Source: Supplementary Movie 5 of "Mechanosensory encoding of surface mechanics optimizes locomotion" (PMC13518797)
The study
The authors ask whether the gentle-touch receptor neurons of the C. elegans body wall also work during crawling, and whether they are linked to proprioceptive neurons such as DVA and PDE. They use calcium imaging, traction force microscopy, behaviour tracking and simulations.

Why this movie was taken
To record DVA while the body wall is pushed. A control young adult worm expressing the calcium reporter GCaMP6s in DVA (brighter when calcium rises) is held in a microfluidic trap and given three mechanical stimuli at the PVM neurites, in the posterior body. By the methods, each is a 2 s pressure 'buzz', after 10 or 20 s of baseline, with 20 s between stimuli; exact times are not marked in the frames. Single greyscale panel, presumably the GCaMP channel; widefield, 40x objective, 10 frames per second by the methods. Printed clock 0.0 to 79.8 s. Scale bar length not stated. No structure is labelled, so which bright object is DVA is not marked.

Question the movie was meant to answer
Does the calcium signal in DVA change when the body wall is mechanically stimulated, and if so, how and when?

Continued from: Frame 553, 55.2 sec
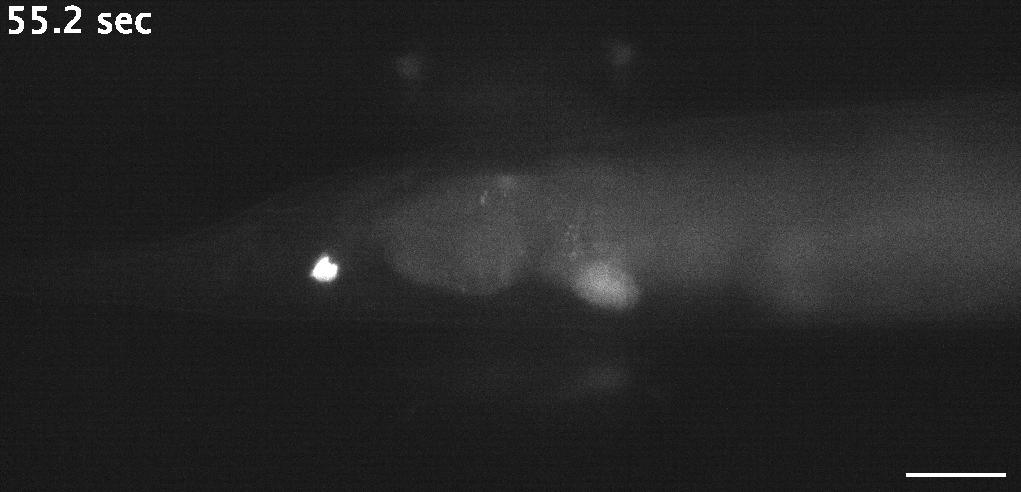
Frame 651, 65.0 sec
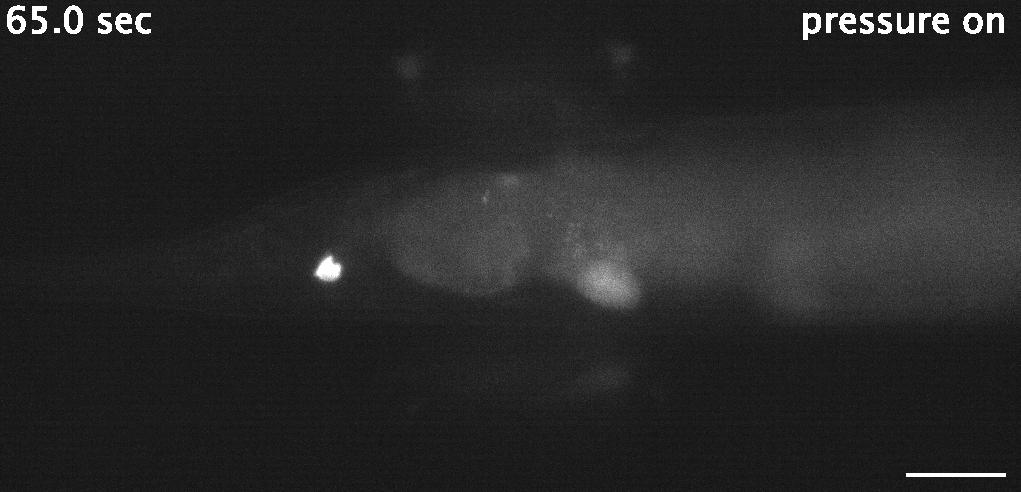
DVA keeps a high calcium level until the third push, but its plateau is not perfectly steady. The presumed soma stays clipped white and notched from 55.2 to 65.0 s, yet its saturated core shrinks by about half between 58 and 60.4 s and then partly recovers by about 61.4 s. The notch, granules and bright gut patch stay in focus, so this is probably a shallow spontaneous dip in calcium. It remains far smaller than the dips during the pushes, which still stand out, although clipping hides its true depth. The saturated core is also smaller than before the second push; slow bleaching explains at least part of that, so a mild cumulative fall in DVA's activity can be neither shown nor excluded.

Between 61.6 and 63.4 s, before any pressure label, the soma shifts slightly toward the head, by more than the granules and gut patch ahead of it, then partly returns. A small contraction of tail muscle probably compresses this region. DVA does not dim strongly, so minor local deformation around the soma is not enough to silence it, though this says nothing about stretch of its process near the push.

"Pressure on" has appeared by 65.0 s, 22 s after the second push, but the tail has not yet slid toward its tip. As before, the force has probably only just begun to act, so DVA's continued brightness is not a failed response.

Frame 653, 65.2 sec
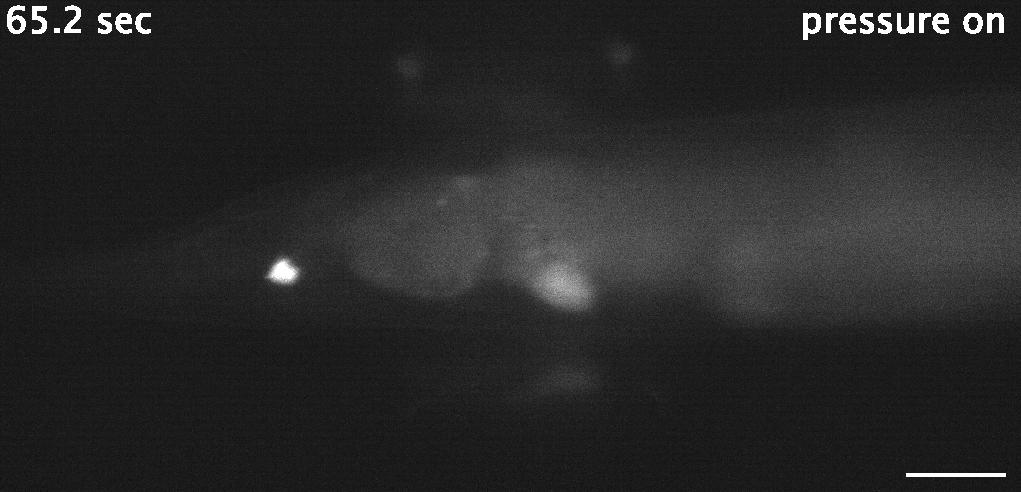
The third push now reaches the body, while DVA is still in its high-calcium state. Within 0.2 s the presumed soma, the oval tissue ahead of it and the bright gut patch slide together toward the tail tip by more than a soma width, while the marks above the worm stay put. The three slides fall 22 s apart, so the mechanical input repeats closely.

The soma stays clipped white; its filled notch and softer edge match the blurred granules ahead, suggesting defocus rather than a calcium rise. The spacing between these structures is unchanged, so this region moves almost as a rigid block, leaving strain on DVA more likely nearer the push.

The stimulus is a buzz, not a steady push. In earlier recordings in this kind of trap, touch receptor neurons showed no visible calcium response to steps or slow stimuli but responded strongly to rapidly oscillating indentation (PMC10635833). PVM could therefore already be signalling and be driven again and again throughout the 2 s, with DVA's fall still hidden by clipping and slow GCaMP6s unbinding. In the second trial, dimming was clear about 0.6 s after the slide, so the test of a third dip is still to come.

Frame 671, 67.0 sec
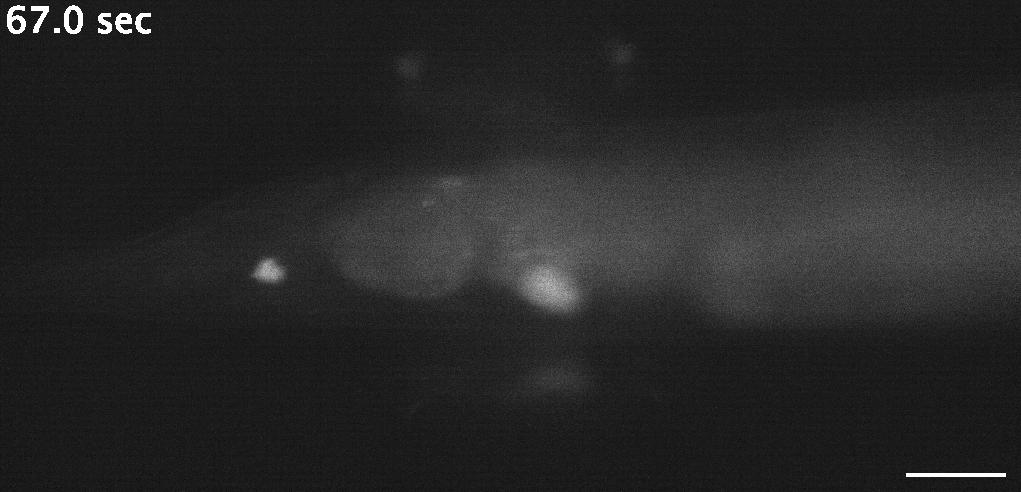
DVA loses calcium during the third push as well, so all three pushes have now lowered its signal. The presumed soma starts to lose its saturated core by 65.6–65.8 s, fades through 66.0 s and is unsaturated grey from 66.4 s, while most of the tail's slide is over by 65.6 s. At 66.8 s the notch and nearby granules are crisp, yet DVA remains dim and the bright gut patch does not fade, so focus again cannot explain the loss.

The fall becomes visible about half a second after the slide, much as in the first two trials, and well before "pressure on" disappears. Its trigger therefore lies in the onset or course of the buzz; a touch response to release is not needed to start it. Calcium entry probably drops early, with clearance and GCaMP6s unbinding stretching out the decline. This third response shows no obvious habituation at its start, though my suggestion of weakening inhibition depends on how long the low state lasts. The tail has not yet recoiled.

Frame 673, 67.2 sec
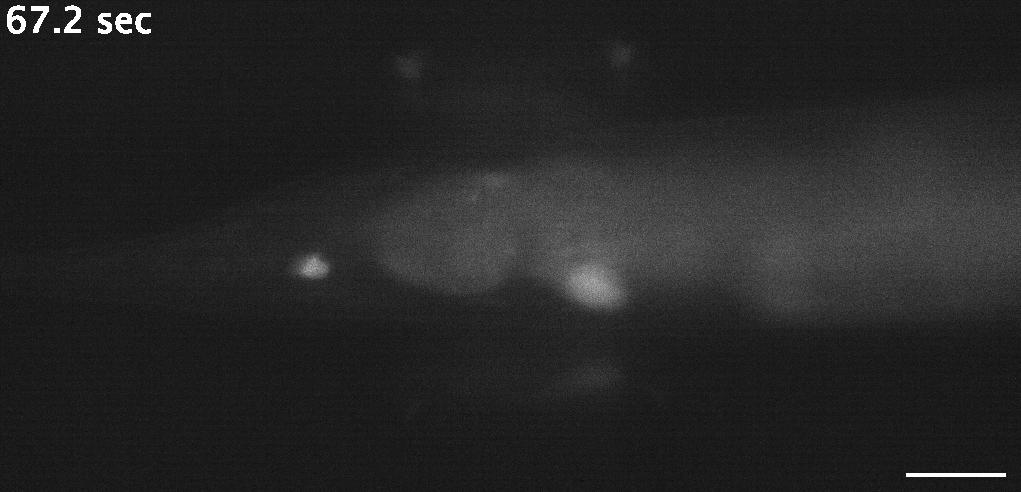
The body wall is released from the third push and the tail springs back, while DVA stays in its low-calcium state. Within 0.2 s the presumed soma, the oval tissue ahead of it and the bright gut patch move toward the head together by more than a soma width, keeping their spacing, while the marks above the worm stay put. Slide and recoil are again about 2 s apart, so all three pushes load and unload this stretch of tail alike.

The soma remains unsaturated grey. Its edge and the nearby granules soften slightly this time, so any small extra dimming could be motion or focus; the main loss was already clear while both were crisp.

Release is itself a mechanical step, and in other work touch receptor channels open at the end of an indentation as well as at its start. Yet touch receptor neurons in this kind of trap showed no visible calcium response to steps, only to rapid oscillation (PMC10635833). A single release signal is therefore probably a weak way to prolong DVA's low state; calcium left raised in PVM or other touched neurons by the buzz is a stronger candidate.

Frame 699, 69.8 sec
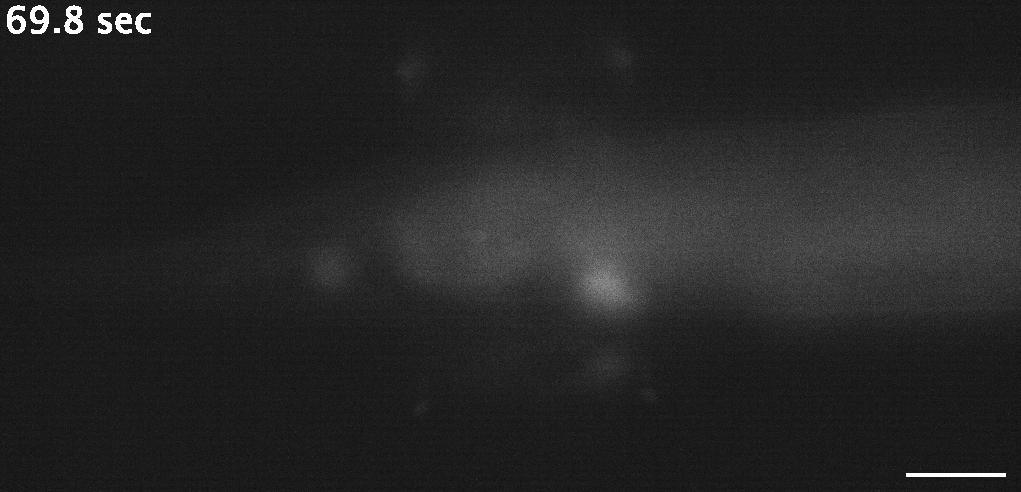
DVA stays in its low-calcium state for at least another 1.6 s after release, and its signal is still falling; beyond that, focus hides it. From 67.6 to 68.8 s the presumed soma is crisp and notched but unsaturated and dims by about a quarter, while the bright gut patch stays steady. This resembles the continued dimming after the first two pushes. The tail's remaining recoil is largely complete by 67.6 s, so for the third time the low state outlasts the visible displacement. This again favours lasting inhibition, or strain out of view, over tension that simply follows tail position.

The steep fade at 69.4–69.8 s should not be read as further calcium loss. The soma spreads into a faint disc just as the gut patch blurs and the granules vanish, with almost no sideways movement. Marks outside the worm change too, so refocusing or movement of the whole device is more likely than muscle contraction. Whether inhibition weakens with repetition cannot be judged until DVA returns to focus.

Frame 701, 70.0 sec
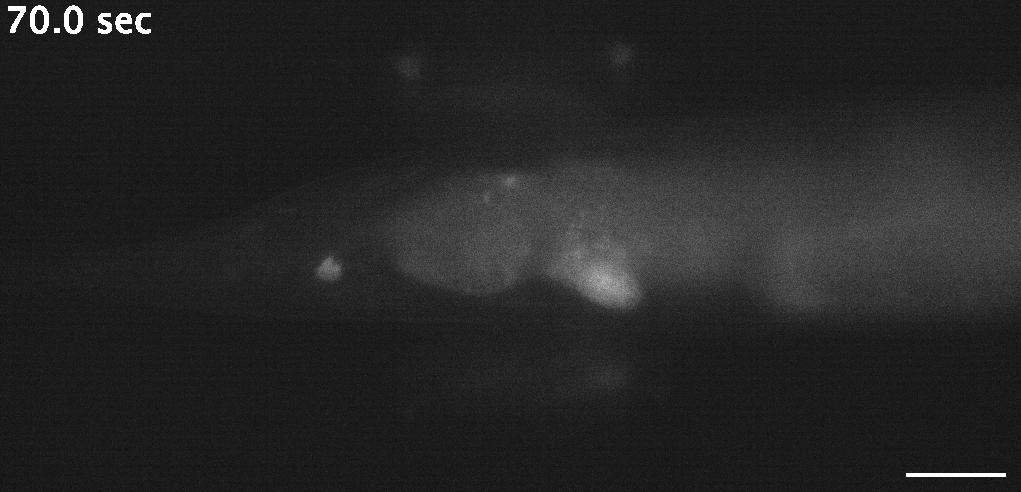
DVA is still in its low-calcium state almost 3 s after the third push ended. Within 0.2 s the presumed soma condenses from a faint disc into a compact, lobed body, brighter than before but still unsaturated grey. The bright gut patch gains a sharp edge and granules reappear in the tissue behind it at the same moment, so the brightening reflects restored focus rather than calcium entry resuming. The fade just before was therefore optical, not a deeper inhibition.

The gut patch now looks drawn out, much as it did around 17.0–17.2 s, so the focal plane probably resembles that one rather than the plane just after release. At those times the unstimulated soma kept a clipped core; now it has none, which makes low calcium the better reading.

At similar delays after the first two pushes DVA was also dim. This neither supports nor weakens my suggestion that inhibition fades with repetition; the next few seconds, if in focus, should tell.

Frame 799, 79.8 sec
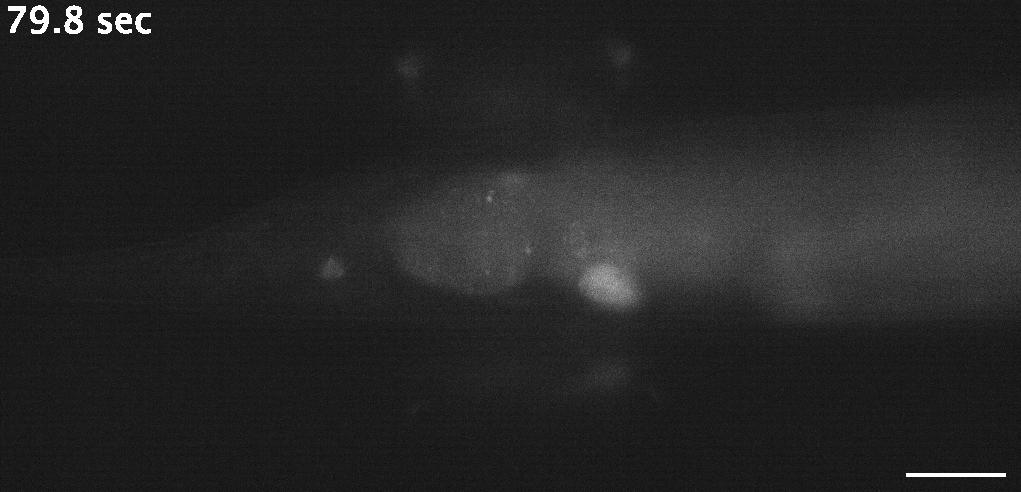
DVA stays in its low-calcium state for the 12.6 s left after the third push, does not switch back on and even falls further. At 70.2–70.8 s the focus swings through a deeper plane, where granules fill the gut and the bright gut patch and the soma shows a spur much as at 17.4 s. The unstimulated soma reached full white there; now it is faint, which confirms low calcium apart from focus. From about 71.6 s the tail lies almost still and in steady focus. The compact presumed soma never regains its clipped core, and its signal falls by about half by 79.8 s while the gut patch loses only a few percent. Calcium entry probably remains suppressed, and slight bleaching can explain only a small part of this late fade.

DVA had begun to saturate again about 6 s after the first push and 5 s after the second. My suggestion that inhibition weakens with repetition is therefore wrong; its duration varies. The continuing fall also suggests that the earlier troughs were cut short by recovery before DVA reached its floor. Slow GCaMP6s unbinding cannot explain so long a low state, nor can tension that simply follows tail position. Lasting synaptic or peptidergic inhibition, or two self-sustaining activity states in DVA, could. A spontaneous change of state may also have prolonged this one.

Overall, all three pushes lowered DVA calcium, with the drop visible within about 0.2–0.6 s of body displacement. This control worm alone cannot show that PVM was required.

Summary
DVA is a tail interneuron and, from other work, a stretch-sensitive proprioceptor. PVM, a gentle-touch receptor, has synaptic contacts with it in the connectome, and PDE synapses strongly onto it (PMC4148232). A body-wall push could therefore reach DVA through touched neurons, or by straining DVA's own process.

In this held worm, the presumed DVA soma kept a high GCaMP6s signal before stimulation (0–21 s), suggesting sustained calcium entry. Each push slid the tail toward its tip by about two soma widths (21.2, 43.2 and 65.2 s), and release let it recoil about 2 s later. DVA visibly dimmed within about 0.2–0.6 s of each slide and was unsaturated by 22.4, 44.6 and 66.4 s. It kept dimming after release, was faintest at 26.4 and 46.8 s, and saturated again from 29.2 and 50.0 s. After the third push it stayed low, and from 71.6 s its signal halved again by 79.8 s. Nearby tissue stayed sharp and a bright gut patch steady during much of the dimming, so calcium loss is more likely than defocus. Calcium entry probably falls early in the push, through synaptic or peptidergic inhibition or tension on DVA itself.

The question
Yes: DVA calcium falls when the body wall is pushed, in all three trials. The signal is still clipped white at 21.2, 43.2 and 65.2 s, visibly lower before each push ends, and lowest after release. It recovers over seconds twice; at 79.8 s it is still low. Between pushes only one shallow dip appears (about 58–61 s), far smaller than these. The movie answers clearly whether the signal changes and in which direction, but only partly when and how. Clipping hides the true onset, the size of the fall and any small initial rise. One control worm, without a mutant lacking PVM function or an unpushed comparison, cannot show whether PVM inhibits DVA or strain silences it directly. The soma's identity is also inferred.

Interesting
1. The low state outlasts the push by very different times: about 6 s, 5 s and more than 12 s before the soma saturates again. DVA may have two self-sustaining states, or receive long-lasting inhibition. In the paper's companion recording of PVM, PDE and neighbouring neurons, three of the four labelled cells brighten with each push and two stay bright for about 9–16 s, so lasting presynaptic activity could hold DVA down; which cell is PVM is not marked there. I am confident that durations vary here, but unsure why; a spontaneous state change could contribute. Unsaturated recordings of PVM, PDE and DVA together, with longer gaps, and mutants lacking peptide or synaptic release would test this.

2. DVA holds high calcium while the worm is held still. Posture in the trap might keep it active, so that touch has something to subtract from. The high signal is clear, but the cause is a guess. Holding worms at different set curvatures while imaging DVA would test it.

3. The tail near DVA moves almost as a block and recoils mostly within a second or two, while DVA stays low. Tension that follows tail position is thus a poor explanation, with moderate confidence, because strain nearer the push is out of view. Imaging strain along DVA's process, and comparing *mec-4*, PVM-ablated and *twk-16* worms, would separate the routes.

